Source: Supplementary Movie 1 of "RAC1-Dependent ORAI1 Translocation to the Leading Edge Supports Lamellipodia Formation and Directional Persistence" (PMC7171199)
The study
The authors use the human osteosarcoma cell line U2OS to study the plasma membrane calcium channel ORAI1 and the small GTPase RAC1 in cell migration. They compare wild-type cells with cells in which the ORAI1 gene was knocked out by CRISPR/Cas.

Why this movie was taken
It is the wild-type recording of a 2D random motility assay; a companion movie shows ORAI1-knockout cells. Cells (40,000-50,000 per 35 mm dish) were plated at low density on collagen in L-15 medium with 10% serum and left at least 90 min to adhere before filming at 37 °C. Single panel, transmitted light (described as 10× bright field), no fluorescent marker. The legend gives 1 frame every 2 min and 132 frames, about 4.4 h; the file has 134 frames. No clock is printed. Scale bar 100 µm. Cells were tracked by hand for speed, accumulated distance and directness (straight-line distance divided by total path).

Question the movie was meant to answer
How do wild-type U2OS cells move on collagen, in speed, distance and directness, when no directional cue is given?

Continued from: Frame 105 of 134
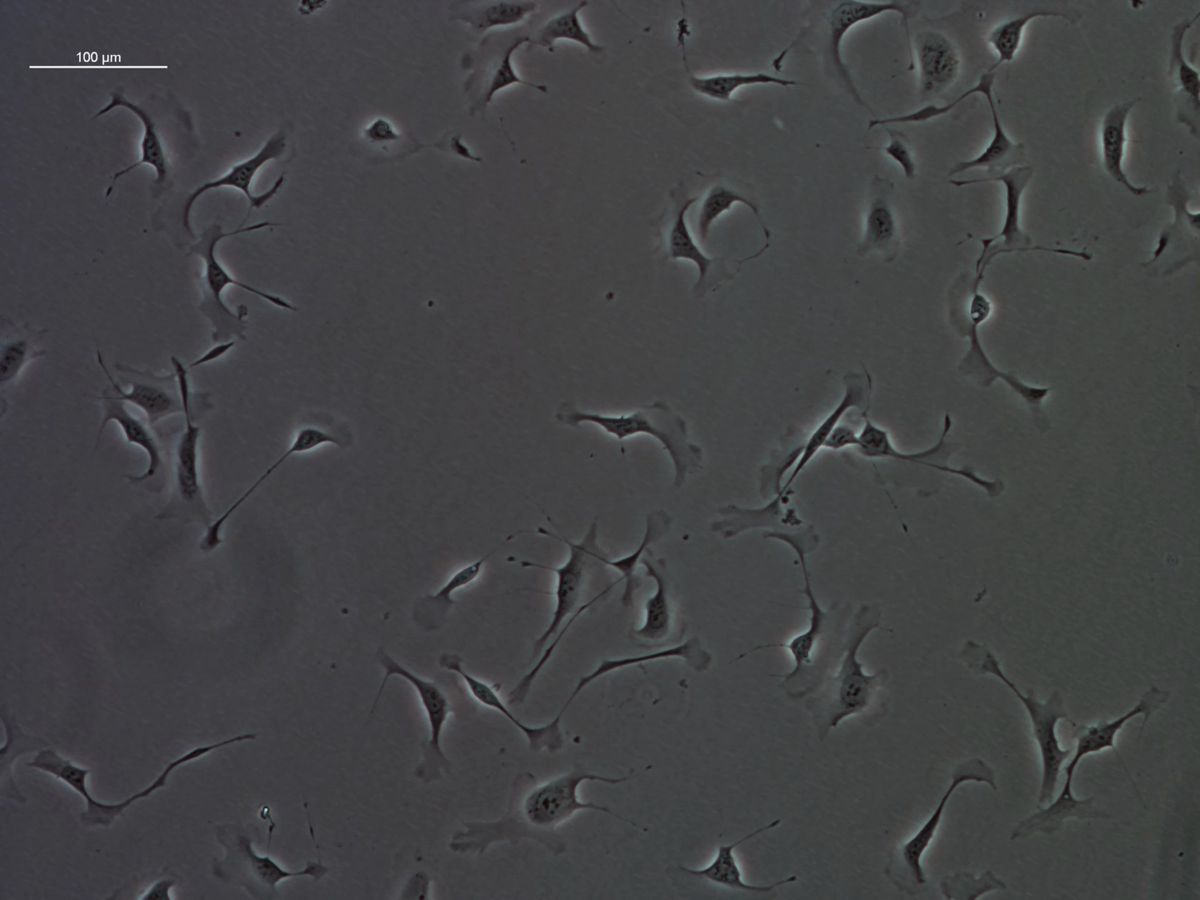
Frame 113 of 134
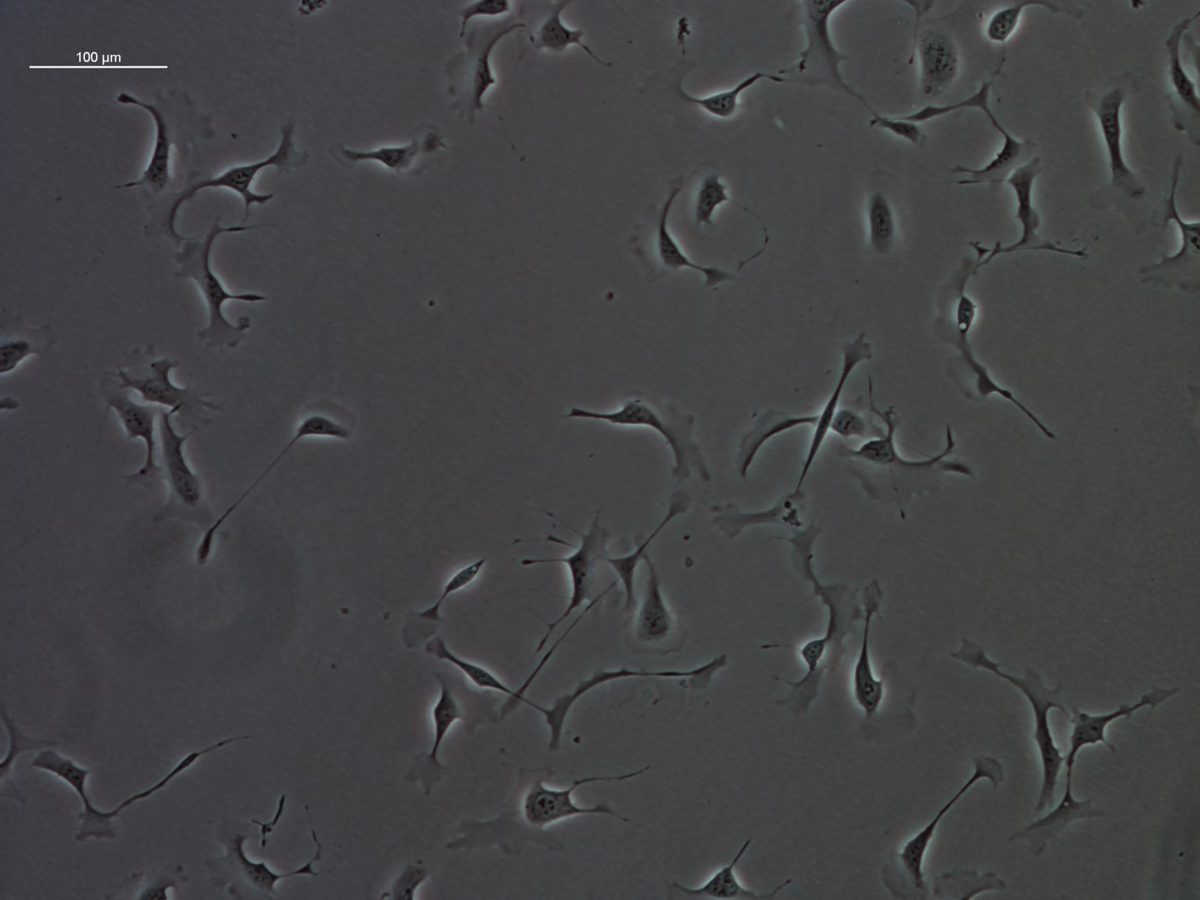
Stored tension again outweighs spreading, and it undoes the flattening that followed tail loss. The cell at lower right of centre stays broad for about 14 min, then collapses into a narrow, tapered cell within about 2 min, with a faint margin left near its nuclear end. Strong adhesions probably only postponed recoil, though its new axis could still set a front.

Several arms also let go within about 2–4 min: a lower-left crescent loses its upper arm and becomes a spindle, and a cell in the right cluster recoils one arm into a short bulb. The upper-centre crescent compacts over several minutes, leaving a fine curved thread.

At upper left of centre, the compact cell re-elongates while the small piece moves about 20 µm toward it, so their thread probably transmits tension.

The left spindle's body slows, gaining about 10 µm toward its upper fan, while its far end creeps about 10 µm the other way. The two ends are thus still pulling apart, and the link between them stretches thinner.

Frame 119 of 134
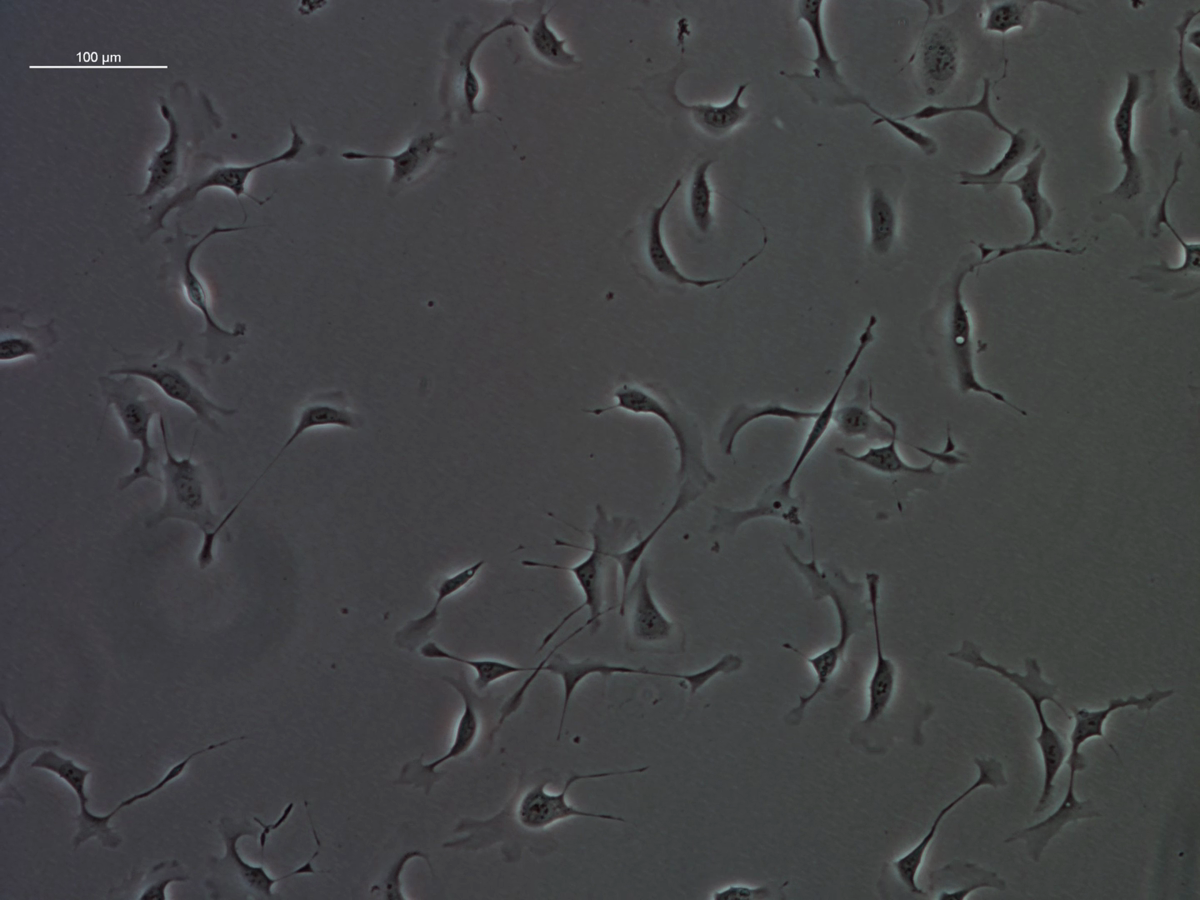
Release of surplus arms is restoring a single concave rear in several cells. At left, a three-armed cell draws in its middle arm within about 4 min and becomes a crescent, its thin fan still on the opposite side. At upper left, a neighbour pulls in its bulb-tipped arm at a similar pace and compacts behind its persistent fan. Near the top, another loses about 25 µm of tail. Tension therefore probably refines polarity here rather than erasing it.

Right of centre, a cell's side arm thins sharply, leaving a small pointed piece at its far end, and its lower tail goes, leaving a speck. The adhesions there probably outlasted the process, though the larger piece may still be tethered.

The compact upper-centre cell re-elongates while its curved thread holds, so its recoil was temporary. The left spindle's upper lamella widens and its far end stops creeping, but the body gains under 10 µm. The large discoid cell at upper right remains unpolarised and in place, so uneven motility persists.

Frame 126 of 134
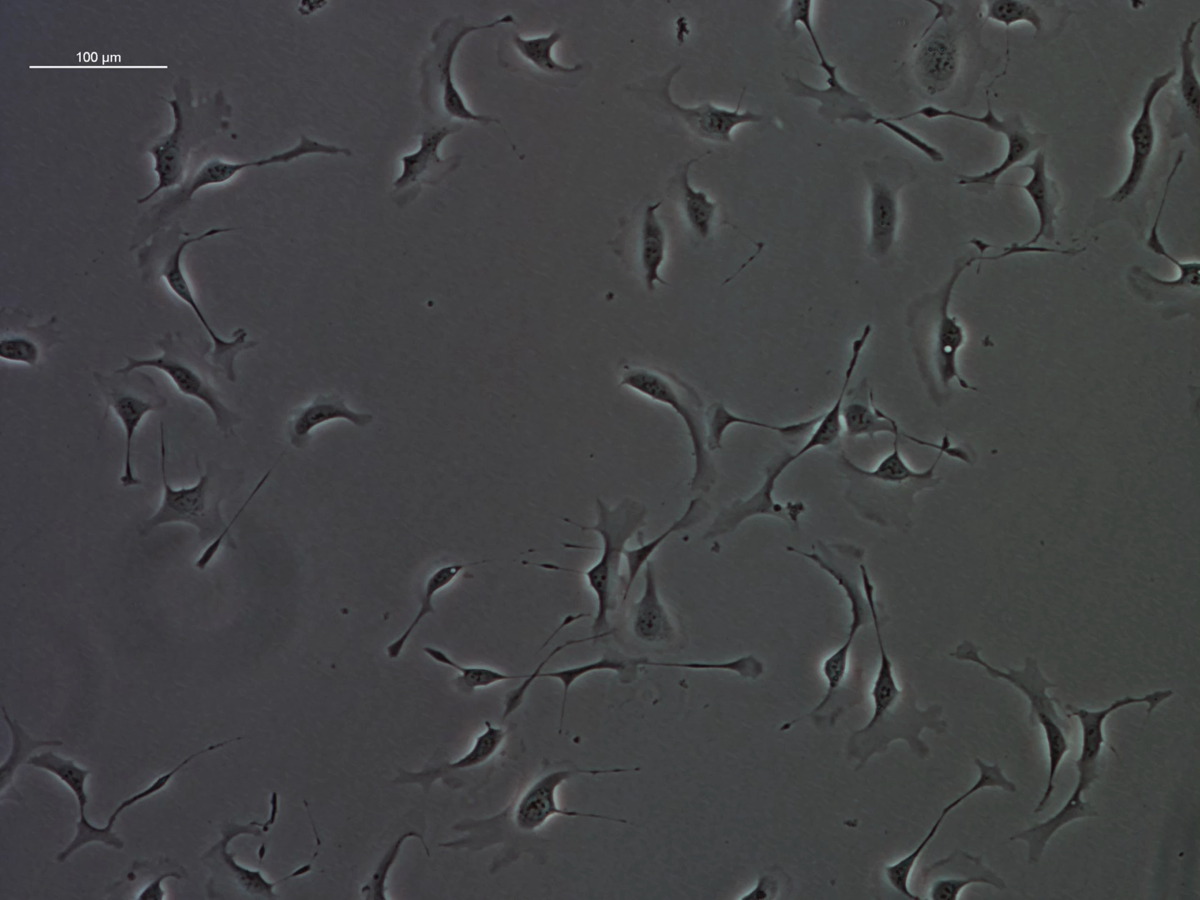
The long link of the left spindle is drawn out into a barely visible thread, but it does not break. The nucleated part rounds into a compact crescent, and the far end stays put as a thin rod without a visible nucleus, with the fine thread still running between them. The body gains almost no ground. The rod's adhesion probably holds the thread under tension, while the body lacks a front strong enough to pull free.

The upper-centre crescent loses most of its curved tail within about 4 min, leaving a beaded remnant on the collagen, and then compacts. At upper left, a bulb-tipped tail is drawn into a cell that keeps its fan on the opposite side, probably sharpening its polarity.

Protrusion also builds: two fan-bearing cells right of centre widen their fans while processes still hold behind. In the cell whose side arm had thinned, the pointed piece now appears joined by a strand, so it was probably still tethered.

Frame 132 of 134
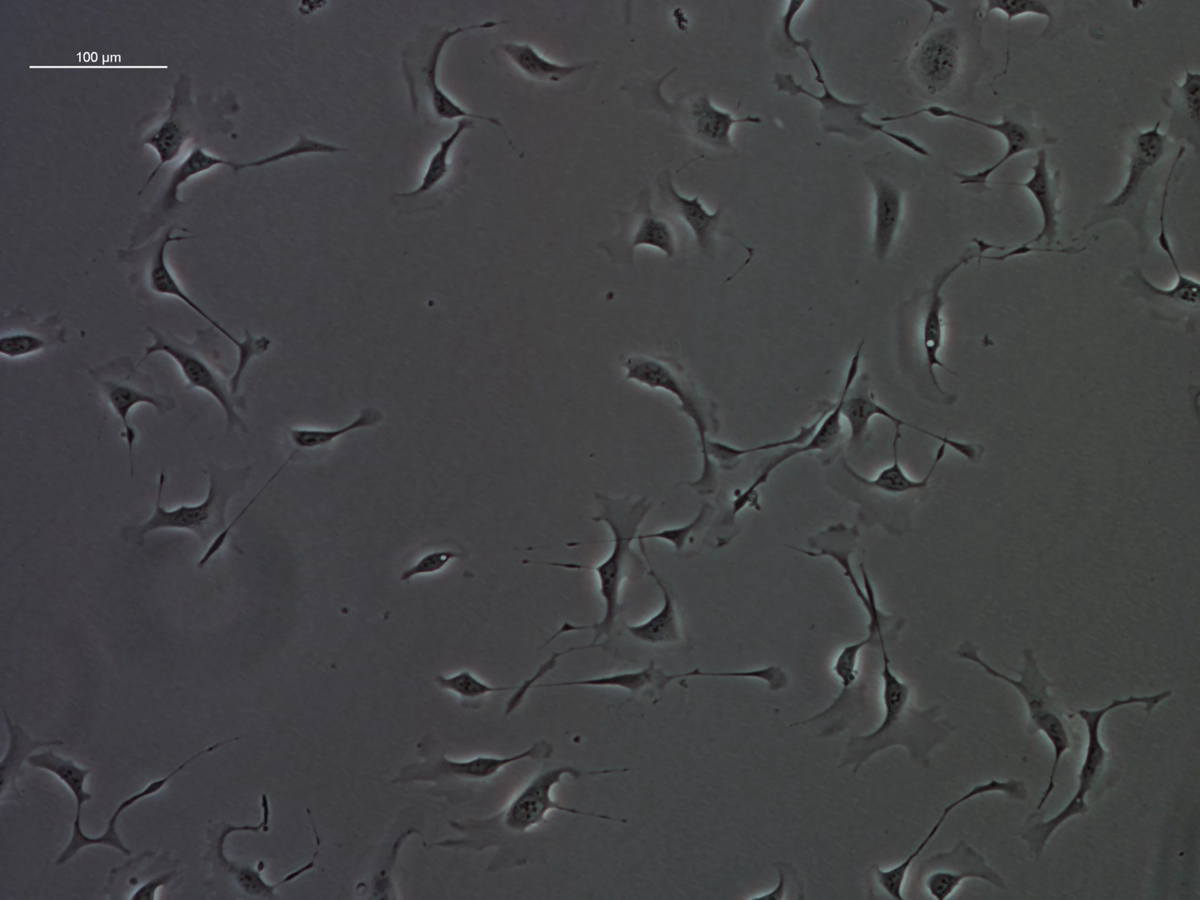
Rear release again reshapes cells fast, and in some it also shifts the body. At lower left of centre, a long-tailed cell loses most of its tail, roughly 45 µm, within about 6 min and becomes compact; its body shifts about 14 µm away from the released end, so part of the recoil becomes displacement. At far right, a spindle draws in its upper end mainly over the last 4 min while a broad lamella stays open at the opposite end, so contraction there probably defines the rear. At left, a crescent reels in its upright tail by about 40 µm, more steadily, while its lamella widens on one side; protrusion and retraction are better matched there.

The left spindle slips backward. Its nucleated body re-elongates and extends its free end by about 20 µm, yet the nucleus moves about 15 µm toward the rod, to which a fine thread still joins it. Tension through that thread is probably pulling it back.

The spindle of the small upper-centre pair contracts into a fan-shaped cell, regaining a single concave margin.

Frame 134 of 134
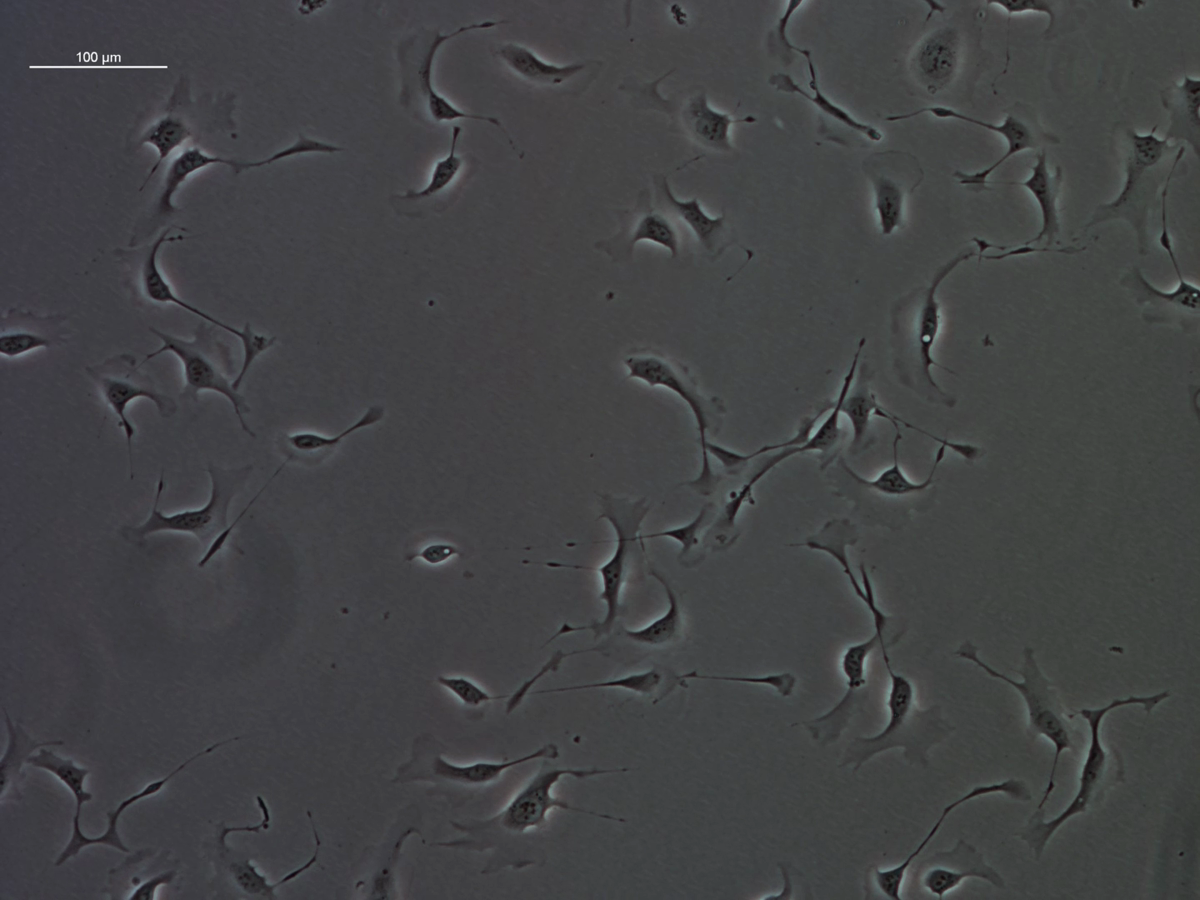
Stored tension is released twice more, with different effects on polarity. Near the top right, a star-shaped sheet with no visible nucleus, joined by a strand to a process from the top edge, first pulls in its lower tail. Within the next 2 min it collapses into a narrow rod, leaving only a faint margin and no clear front. Just below it, an elongated cell changes little until the last 2–4 min, then draws in its lower end by roughly 20 µm while a thin lamella stands open opposite. Contraction with local adhesion failure probably made that end the rear, another case of rear-first symmetry breaking.

The cell at lower left of centre that had just lost its tail compacts further and shifts only a few micrometres more, so its recoil is nearly spent. The left spindle's body hardly moves, with the fine thread still reaching toward the rod.

The recording ends with polarity still being made and lost cell by cell. Wild-type movement is thus intermittent and uneven without a cue.

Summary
U2OS cells crawl as single mesenchymal cells: a thin lamella advances while contractile tension pulls against an adherent rear. In general RAC1-driven actin assembly powers such fronts and calcium can tune contraction and adhesion, but neither was visible here. At 0 min, crescents with fans facing different ways lay among round, unpolarised cells. By 22 min the fans were clearly leading. From about 36 min, several round cells broke symmetry by collapsing one margin, which became the rear; others bulged sideways or drew out a tail.

Between roughly 50 and 265 min, tails and arms repeatedly let go, often within 2–6 min, with different outcomes: advance, compaction, turning or loss of shape. Fibroblasts likewise move discontinuously, with abrupt rear retractions (PMC10881163). Of two cells that collapsed just before 96 min, one respread by 108 min; the other stayed refractile, elongating and rounding again, until it flattened by about 148 min. From about 180 min two crescents became double-ended spindles; one kept advancing for some 45 min before stalling on a fine thread, the other stalled and then reversed. At 266 min polarity was still being made and lost. Retraction was faster than travel. Some recoils carried the body about 15 µm (frames 46–49, 126–132), but many gave no spurt.

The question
The movie largely answers this. Nuclei of 35 cells could be followed for 260 min. Median speed was about 0.55 µm/min (middle half 0.46–0.75, sampled every 10 min) and stayed roughly steady. Median accumulated distance was about 145 µm and median net displacement about 65 µm (range 14–169 µm). Directness had a median of about 0.5 but ran from under 0.1 to almost 0.9, and net directions showed no common bias. Wild-type cells therefore move slowly, intermittently and without a shared direction, and differ most in how straight they go: some kept one axis throughout, while others turned or reversed (frames 82, 105). These are automated tracks of one field, not the authors' hand tracks. This recording alone cannot show what ORAI1 or RAC1 contributes; that needs the knockout movie.

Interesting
1. Polarity outlasts collapse. The refractile cell right of centre compacted twice yet kept its fan and moved into it (frames 49–82). Surviving adhesions or actin could store direction. Fairly sure of the behaviour, unsure of the mechanism. Image paxillin, F-actin and a RAC1 biosensor while cutting tails by laser.

2. Process ends without a visible nucleus behave almost like small cells. The central spindle's far end turned and opened a lamella (frames 91–98), a piece at upper left moved back toward its cell (frames 105–113), and a tail end at bottom left stretched back along its thread until the two formed one process (frames 75–91). At least the last stayed threaded to its cell throughout. They could be locally polarised ends or nearly severed cytoplasts. Fairly sure of the behaviour, low confidence that any was cut off. Use membrane and nuclear labels at high resolution, with photobleaching to test continuity.

3. One large, flat cell near the top right stayed unpolarised and almost in place throughout, with a net shift of about 14 µm in 260 min. It may be senescent or polyploid, or contract weakly. Confident of its immobility, guessing the cause. Test DNA content, senescence markers and traction force.

